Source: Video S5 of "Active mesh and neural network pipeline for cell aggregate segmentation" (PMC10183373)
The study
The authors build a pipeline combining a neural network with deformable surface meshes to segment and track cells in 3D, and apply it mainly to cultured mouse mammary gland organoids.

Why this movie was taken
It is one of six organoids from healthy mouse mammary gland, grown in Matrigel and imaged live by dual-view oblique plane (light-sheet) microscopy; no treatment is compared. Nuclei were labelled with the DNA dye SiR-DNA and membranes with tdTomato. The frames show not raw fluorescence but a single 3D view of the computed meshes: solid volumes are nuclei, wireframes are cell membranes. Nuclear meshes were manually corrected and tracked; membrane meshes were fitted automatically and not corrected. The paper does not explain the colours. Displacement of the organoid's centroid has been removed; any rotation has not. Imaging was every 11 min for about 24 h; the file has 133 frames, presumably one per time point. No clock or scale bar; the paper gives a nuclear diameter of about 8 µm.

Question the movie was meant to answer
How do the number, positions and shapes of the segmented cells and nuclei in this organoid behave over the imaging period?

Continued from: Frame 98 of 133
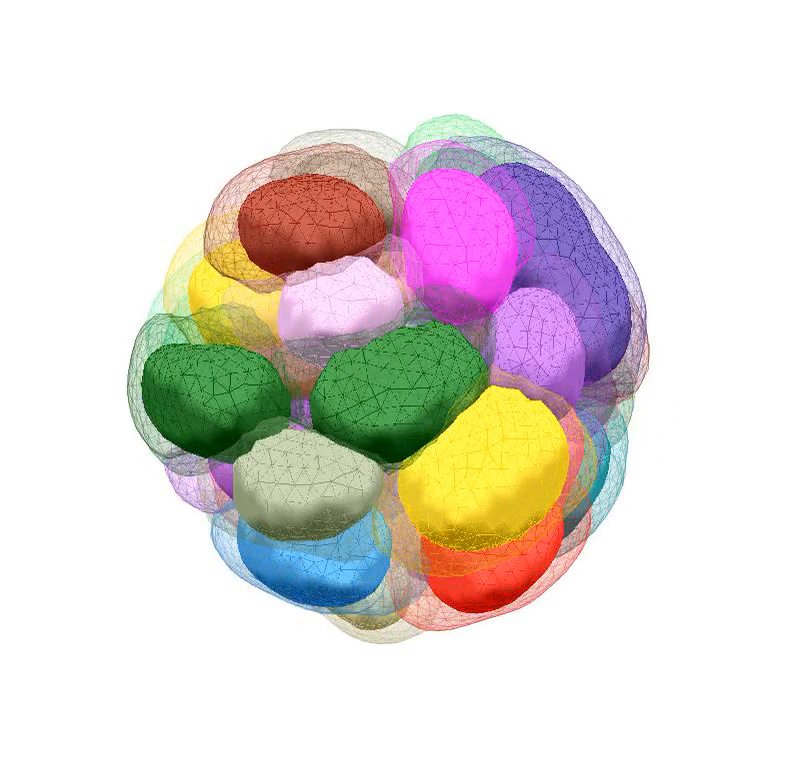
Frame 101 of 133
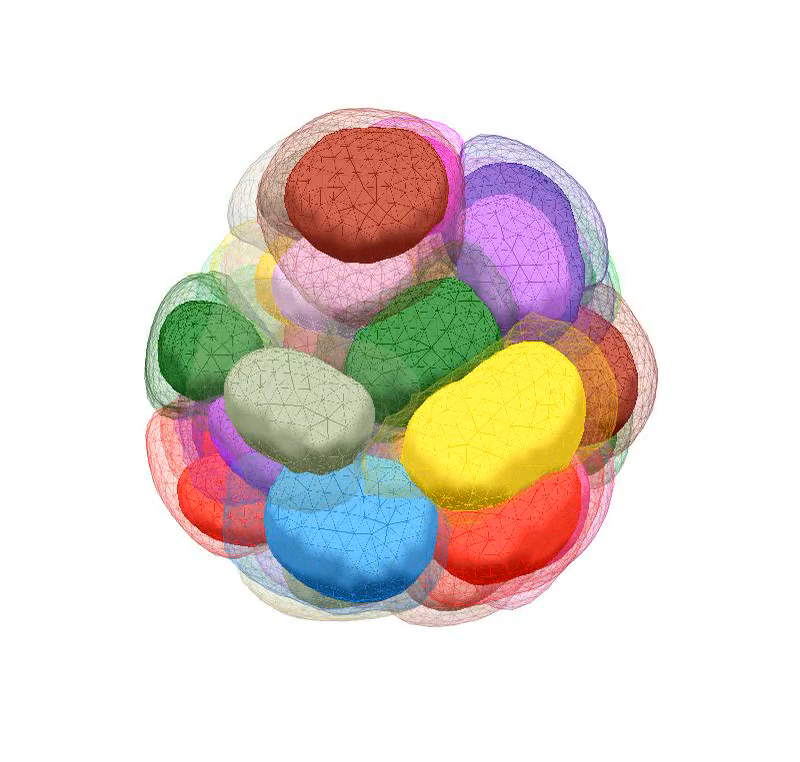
The upward turning continues for about half an hour but slows, and local exchange becomes more obvious. The central and lower nuclei climb most in the first 11 minutes, then more gradually, while a flank nucleus comes into view low on one side and another on the opposite side.

At the top, a cell moves against simple turning. Its nucleus crosses sideways, looks larger as it comes forward, and covers a neighbour that has narrowed and slipped up behind it. The pale nucleus below barely climbs and is partly overlapped. On the adjoining flank, a smaller nucleus rises by about half a nuclear diameter and covers a long one, so surface cells still override one another, probably by crawling as cadherin contacts yield.

The leading lower nucleus loses its flattened upper edge and becomes a smooth, tilted oval as the two cells ahead separate, suggesting relief from crowding. The large superficial nucleus instead lengthens and becomes slightly notched, perhaps from squeezing; it remains one nucleus, so this is not division.

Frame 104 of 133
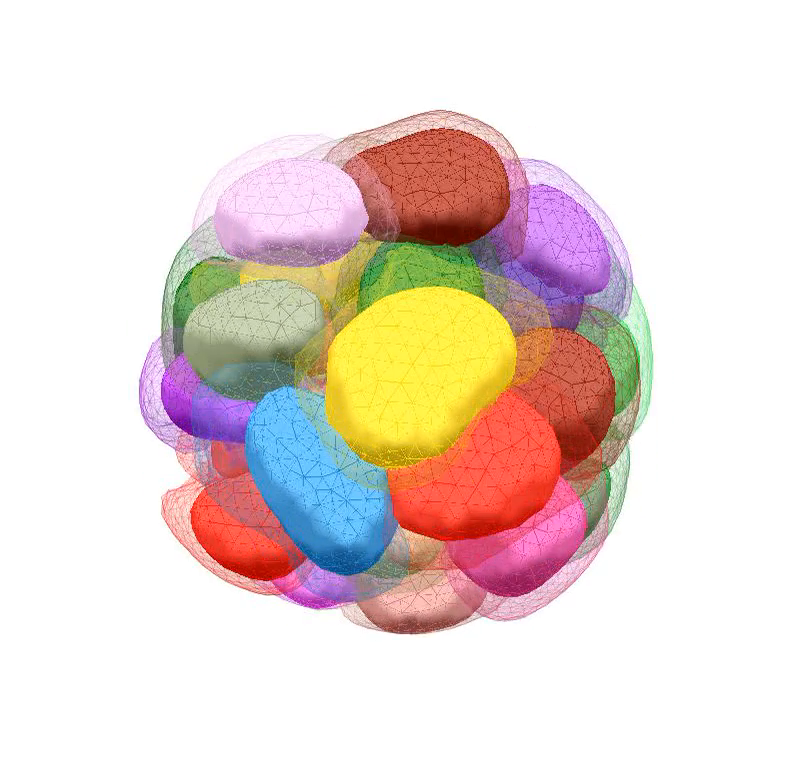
The turning that was slowing picks up again, so the lull was brief. Near-face cells still move upward but now also sideways. The large superficial cell accelerates over the half hour, slides over the central nucleus just above it and covers much of it. The cell beneath follows into fuller view, and others appear along the lower margin. One flank climbs, so most of the ball is probably turning about a tilted axis.

At the top, the earlier override comes undone within about 20 minutes: the overlying cell moves sideways and the pale nucleus beneath emerges, drifting the opposite way, which uniform turning cannot explain. Cadherin contacts there are probably yielding and reforming.

Nuclear shapes follow the crowding. The large nucleus loses its notch and becomes a smooth oval, supporting temporary squeezing, while its broad lower neighbour narrows into a tilted oblong as the advancing pair moves alongside, though turning could also present it more edge-on. No division is evident, and the ball stays cohesive.

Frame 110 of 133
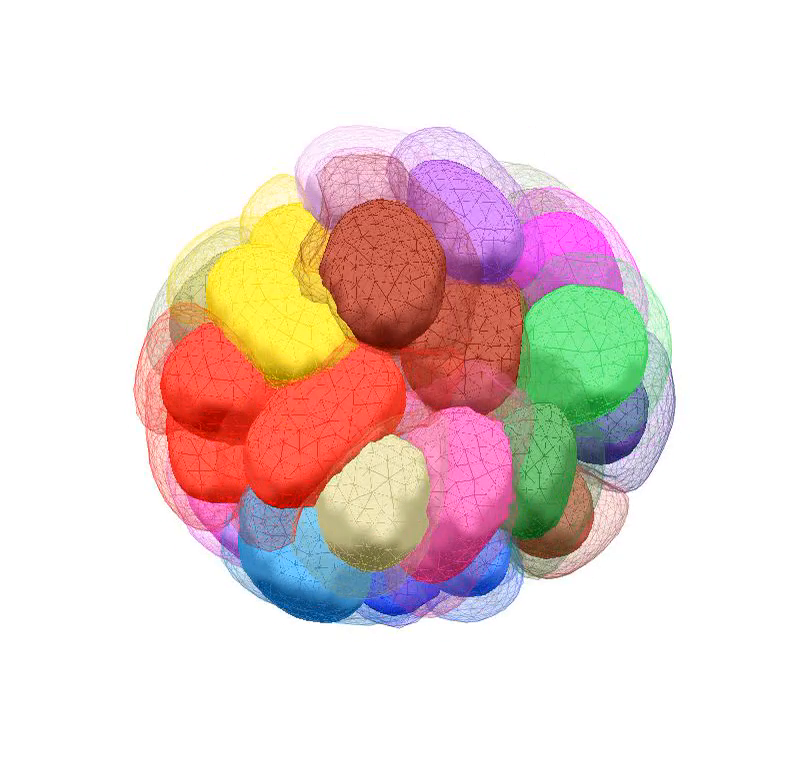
The organoid's upward turning gives way within about an hour to mainly sideways turning. The large superficial cell crosses from the centre to the flank, its large follower takes over the centre, and cells from the trailing flank come into full view as those ahead slip behind. Such a broad shift suggests that much of the ball turns about a new axis, probably because crawling directions realign.

The turning still includes shear. The cell beside the leading pair descends, fastest about 40 minutes in, and is partly covered, while a nucleus on the adjoining flank climbs past it. At the top, one cell descends over the near face as its pale neighbour drifts the opposite way and disappears. A deep cell emerges at the bottom and wedges in front of its neighbours, so cadherin contacts probably keep yielding.

The descending nucleus broadens as its neighbours move on, supporting relief from crowding. The leading nucleus becomes narrower and tilted, but its approach to the flank could explain that. No division is clear.

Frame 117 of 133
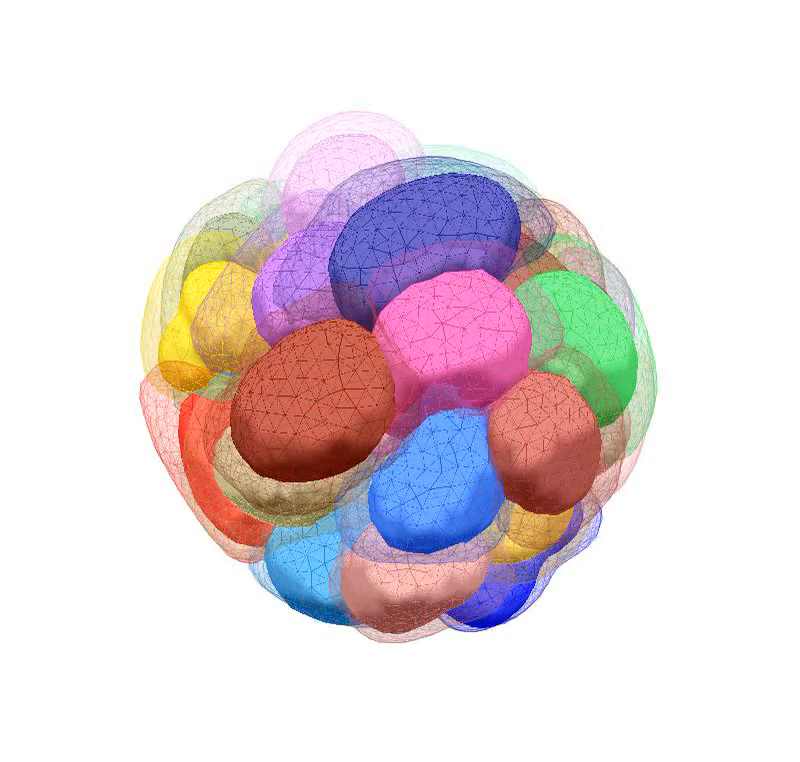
The sideways turning gives way to a swirl over about 77 minutes. Cells on one flank climb with the central ones, those at the top cross, and those on the opposite flank descend. The circulation still shears: a descending cell overrides a slower neighbour beside the lower flank, while a cell rising through the centre slides over the large nucleus ahead of it. Crawling directions have probably realigned again, with cadherin contacts yielding between streams.

Early on, two neighbouring nuclei seem to swell in turn: one spreads over the place of those above it, then 11 minutes later the next becomes a two-lobed body, which resolves at the following time point into two full-sized nuclei. Growth cannot be that fast, and fresh daughters should be small and compact. One of the pair also keeps its identity, and a large, half-covered nucleus already lay close to where its partner appears. These are therefore most likely tightly pressed nuclei briefly enclosed in one mesh, although division cannot be excluded.

The lower of the pair, flattened against its partner, becomes rounder as it climbs, while its partner's facing edge is progressively covered. This suggests changing contact pressure. A cell at the top now bulges outward, but remains attached.

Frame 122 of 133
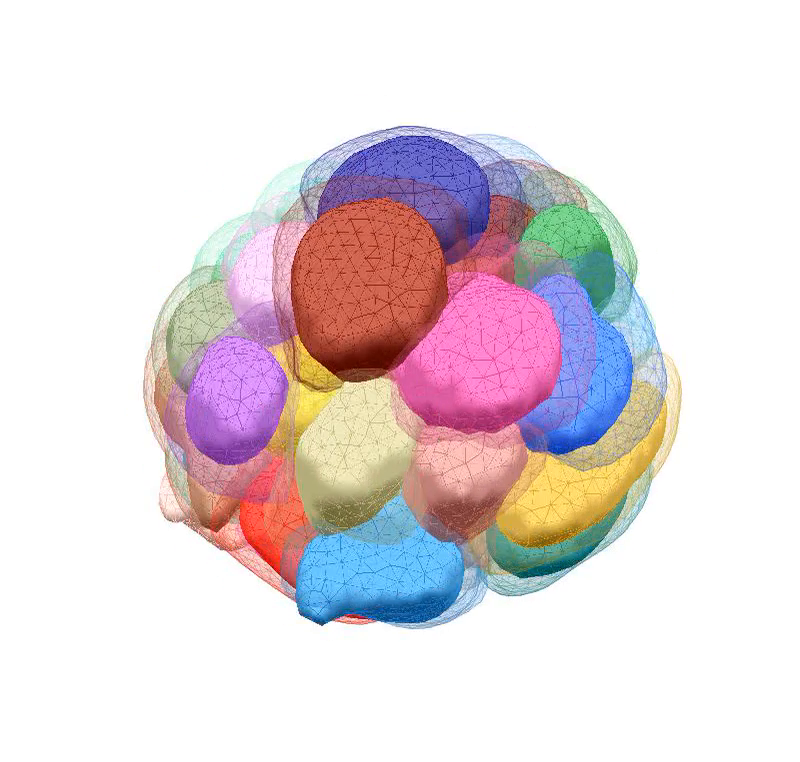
The swirl continues for about 55 minutes, but two central cells break ranks. Cells on one flank climb and slip behind, top and opposite-flank cells descend the far side, and the bottom cell moves across beneath them. The leading superficial cell instead climbs past its descending neighbour. In the first half hour it squeezes the central nucleus beside it into a strip. That nucleus then emerges, turns downward and rounds up at full width within about 20 minutes, so confinement was again reversible. As it advances, the nucleus below tapers to a wedge, suggesting that pressure passes to the next cell. Actomyosin-driven crawling with yielding cadherin contacts probably explains this.

A small extra nucleus appears for one time point beside a suddenly shortened neighbour, then is gone as that neighbour becomes long and slightly waisted. Daughters would not re-fuse, so one elongated nucleus was probably split by segmentation; a briefly exposed fragment is less likely.

The bulging top cell settles back into the contour, confirming that it stayed attached.

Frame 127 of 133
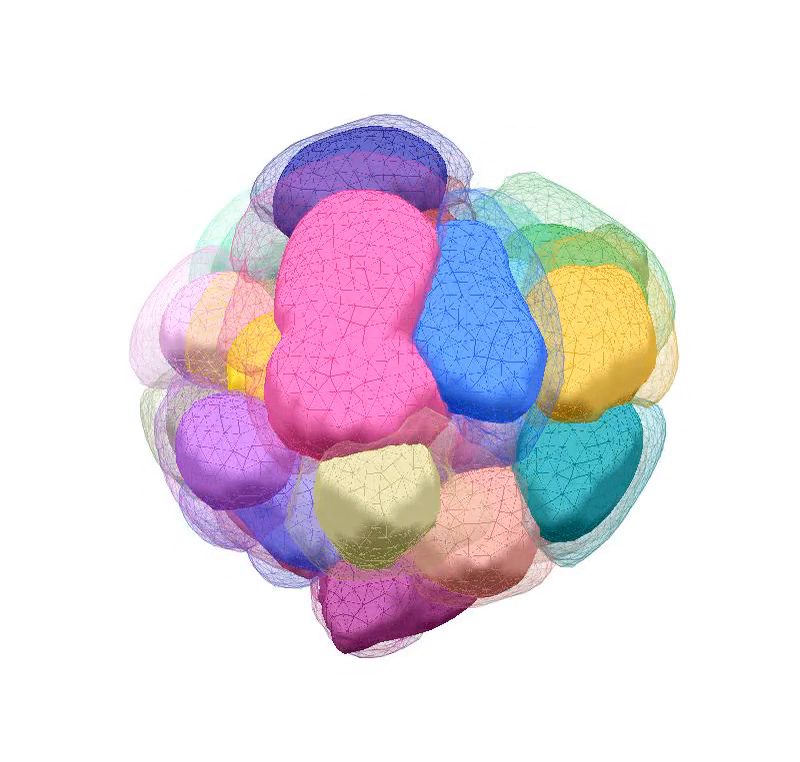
The swirl persists for about half an hour, then stalls. While it lasts it still shears: cells on one flank climb, the foremost by about a nuclear diameter, while one on the opposite flank sinks a little. The large superficial cell that had been climbing nearly stops and the lower central cells shift only slightly. In the last two steps the circulation is almost gone, so the crawling that drove it has probably lost its common direction.

The recently rounded central nucleus slides inward between these slower cells. Over the middle half hour it stretches and bends around the pale nucleus below, again suggesting confinement. The climbing flank nucleus changes from long to rounded, perhaps from eased crowding, though orientation could contribute.

In the last step the bent nucleus appears to swallow the stalled one, becoming a waisted body that fills both positions. Two nuclei enclosed in one mesh is far likelier than growth or fusion. At the bottom, a body roughly doubles within 11 minutes, changes identity twice and shrinks, so probably neighbouring nuclei were merged and relabelled; mitosis or death cannot be inferred. A small irregular body also juts briefly from the climbing flank, either a fragment or poor segmentation. The ball remains cohesive.

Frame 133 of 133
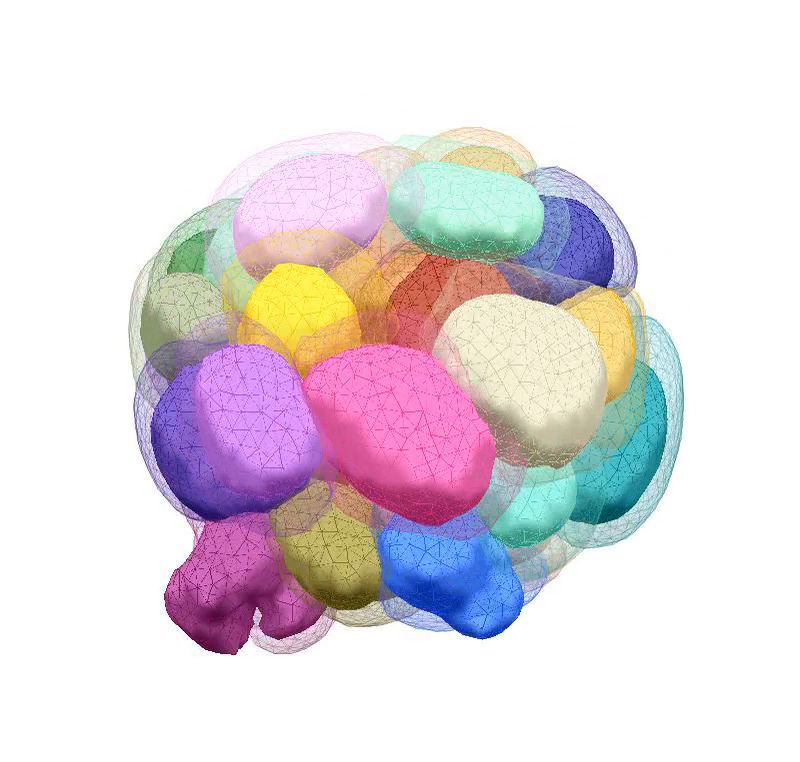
The organoid's collective turning reverses in the final hour. Cells on the flank that had been sinking now climb, the top cell crosses the other way and slips behind the opposite flank, and a central cell follows it, while for the first half hour or so much of the near face moves downward instead of upward. By the last two steps the circulation runs at about 30° per hour in the new sense. The turning here therefore has no fixed handedness, probably because cells realign their crawling together. It still shears: one central cell descends more than a nuclear diameter to the lower margin while its neighbour initially stays near the pivot. The descending nucleus lies crosswise as the other advances, probably yielding to pressure as cadherin contacts remodel.

The doubled body resolves within 11 minutes into two full-sized nuclei at the previous sites, supporting a mesh merger rather than division.

At the bottom, a protruding body appears in two parts, then one, with a small separate body beside it for about 30 minutes before ending deeply notched. Merged neighbours, a shed fragment or poor segmentation are possible; death or division is unproven.

More nuclei are visible than at the start, but orientation contributes. Over the day, convincing divisions on this face were few and mostly early, while cell exchange and changing rotation persisted within a cohesive ball.

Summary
Mammary epithelial cells in Matrigel probably hold together through cadherins while crawling on matrix and neighbours with actomyosin; neither was labelled. The organoid began as a compact ball with about a dozen visible nuclei. Three or four probable divisions occurred within the first 1.5 h, and another at about 9 h.

From 1.5 to 10 h, cells mainly exchanged neighbours and layers, including a buried cell that surfaced in about half an hour. Rigid turning then accounted for only about a third of the motion on the near face. From about 13 h, collective motion became stronger, accounting for about 60% later on at roughly 30° per hour, but kept changing direction: downward flow near 14.5 h, sideways near 15 h, a swirl by 16 h, upward turning around 18 h, sideways turning by 20 h, another swirl from 21 h that stalled near 23 h, and the opposite swirl in the last hour. Cells sheared past one another throughout, and nuclei bent or narrowed in tight gaps, then recovered.

Each interval showed little net growth, but the outline ends about a fifth wider, after a temporary shrinkage of about 10% in area near 20–21 h. The ball stayed cohesive. Whether it formed a lumen cannot be judged.

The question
The movie answers this partly. Position is clearest: nuclei exchange places sideways and in depth (frames 26–57), then join shifting, non-rigid rotation (frames 81–133). Exchange is not just rotation misread: in the authors' companion view with solid rotation removed (Video S11), cells still change neighbours. Shapes are mostly smooth and rounded, with reversible bending or narrowing (frames 57, 74 and 96).

Number probably rises, supported by likely divisions near frames 1–9 and 50, more visible nuclei and overall enlargement (frames 1, 51, 90, 110 and 133). A total cannot be counted, because one view hides the far side. Merged or split meshes (near frames 111–112, 118, 123–127 and 133) also limit counts and late shape readings, and uncorrected membranes make cell shape less reliable than nuclear shape.

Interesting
1. Collective turning changes axis within about an hour, reverses its sense near the end, and is never sustained as rigid rotation. Cells may repeatedly renegotiate crawling direction without a stable polarity; in a model, cells that align polarity with their own velocity rotate together when confined (PMC4686989). I am fairly sure of the changes, less so of the cause. Fit a rotation to all 3D tracks, measure the residual motion, then perturb Rac, myosin or E-cadherin.

2. Nuclei bend or narrow as neighbours pass, then recover within about 20–30 minutes. This suggests elastic squeezing during intercalation, like the recoil of nuclei leaving tight pores in migrating tumour cells (PMC6627020). I am moderately sure, since turning also changes apparent shape. Measure 3D shape and volume against raw SiR-DNA, and compare lamin A/C depletion or myosin inhibition.

3. The ball enlarges although convincing divisions on this face are few after the first hours. Hidden divisions contribute: Video S11 shows one on the far side between frames 51 and 52, where a large nucleus gives way to two side by side, and possibly another near frame 48. Cell growth or a small fluid space could add to this. Enlargement is fairly sure, its full cause uncertain. Count all nuclei and sum cell volumes over time, with a FUCCI cell-cycle reporter and a lumen marker. A caspase reporter would test whether the lobed bodies at the lower margin are dying cells or segmentation errors.

